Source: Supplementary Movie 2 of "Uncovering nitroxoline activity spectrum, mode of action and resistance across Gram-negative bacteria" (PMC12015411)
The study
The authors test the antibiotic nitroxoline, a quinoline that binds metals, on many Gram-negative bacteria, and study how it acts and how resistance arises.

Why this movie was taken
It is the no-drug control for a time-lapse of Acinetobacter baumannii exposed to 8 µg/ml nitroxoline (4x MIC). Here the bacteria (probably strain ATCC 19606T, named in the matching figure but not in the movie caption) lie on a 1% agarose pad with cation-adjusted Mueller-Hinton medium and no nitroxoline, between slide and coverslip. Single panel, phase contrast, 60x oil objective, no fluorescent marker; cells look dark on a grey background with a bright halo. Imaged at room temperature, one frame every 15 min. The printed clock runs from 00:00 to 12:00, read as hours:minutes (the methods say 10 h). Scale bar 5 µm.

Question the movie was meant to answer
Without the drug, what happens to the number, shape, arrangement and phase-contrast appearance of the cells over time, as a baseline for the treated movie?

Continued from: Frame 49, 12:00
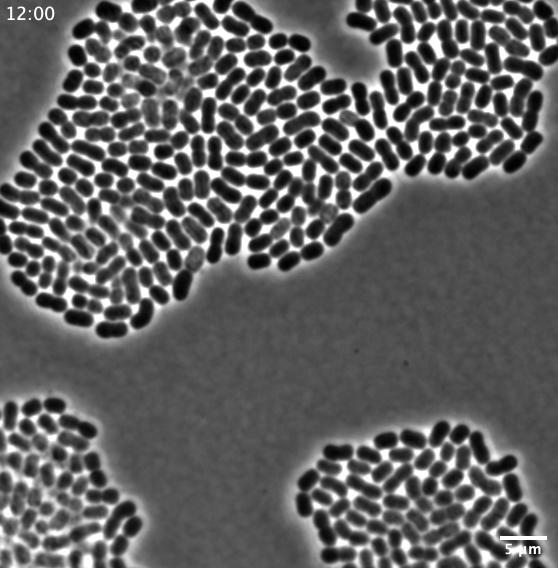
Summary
*Acinetobacter baumannii* grows by elongating its wall and splitting at midcell. From 00:00 to about 02:00 roughly 15 rods multiplied to several hundred, doubling in about 30 min at the fastest. Related cells divided nearly in step at first, then drifted apart. Elongation against neighbours, with lingering pole contacts, probably folded chains into flat patches; neighbouring colonies touched by 01:15, three had fused by 01:30, and a fourth joined by 02:00. From about 01:30 enclosed interiors developed pale, overlapping cells, probably buckling out of the layer.

Elongation was already slowing by 02:00 and nearly stopped by 02:30. Some septa finished, leaving shorter daughters, but many waisted cells stayed joined. Arrest then lasted to 12:00. Oxygen shortage is my leading guess for the cause, but nothing here tests it. Arrested cells still changed. From 04:15 scattered rods darkened one by one, reaching about a third of those followed by 08:00, and longer rods shortened by around 14% by 12:00. Parts of the buckled patches in the central and lower-right colonies settled flat again. From about 06:30 cells that had usually darkened first began to fade, about one in six by 12:00, and one became oval.

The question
The movie answers this partly. Cell number rises steeply for about two hours (00:00 to 02:00), then stays essentially flat (02:30 to 12:00); exact totals are lost because colonies leave the field and overlap. Rods become shorter and more crowded during growth (00:00, 01:30), then longer ones shorten again without dividing during arrest (04:00, 07:15 and 12:00). Scattered pairs become colonies that merge into a sheet (01:30 and 04:45). Most cells stay phase-dark, many of them darker than at 04:00, with overlap-related paleness in interiors and a growing minority of faded cells (09:30 and 12:00). The early baseline is clear: in the paired treated movie the cells do not multiply. Later, arrest limits the comparison: a treated population must be judged against non-growing, slowly deteriorating controls, and viability is not shown. One field gives no measure of variation.

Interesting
First, arrest reached margin and interior cells together and left many waists unresolved. This could mean an energy shortage through lost oxygen. I am confident of the arrest, but not of its cause. Gas-permeable chambers, controlled temperature, reduced illumination and fresh medium would separate the explanations; a membrane-potential dye and regrowth would test energy state and viability.

Second, arrested cells darkened and long rods shortened at different times in neighbouring cells, and some later faded; in the bent pair one half became grainy and oval while its sister stayed dark. This suggests loss of turgor and condensation, then leakage and death, with a closed septum between those sisters. I am confident of the shortening and fading, less sure of turgor loss or death; drying of the pad could contribute. A membrane dye, propidium iodide, a cell-wall label and a humidity-controlled pad would test it.

Third, pale, overlapping patches arose independently in crowded interiors before arrest, and two of them partly settled flat as cells shrank. Compression probably drives buckling, and its relief may reverse it; confidence is moderate. Confocal stacks of fluorescent cells, with pad stiffness varied, would show whether a second layer forms and when.

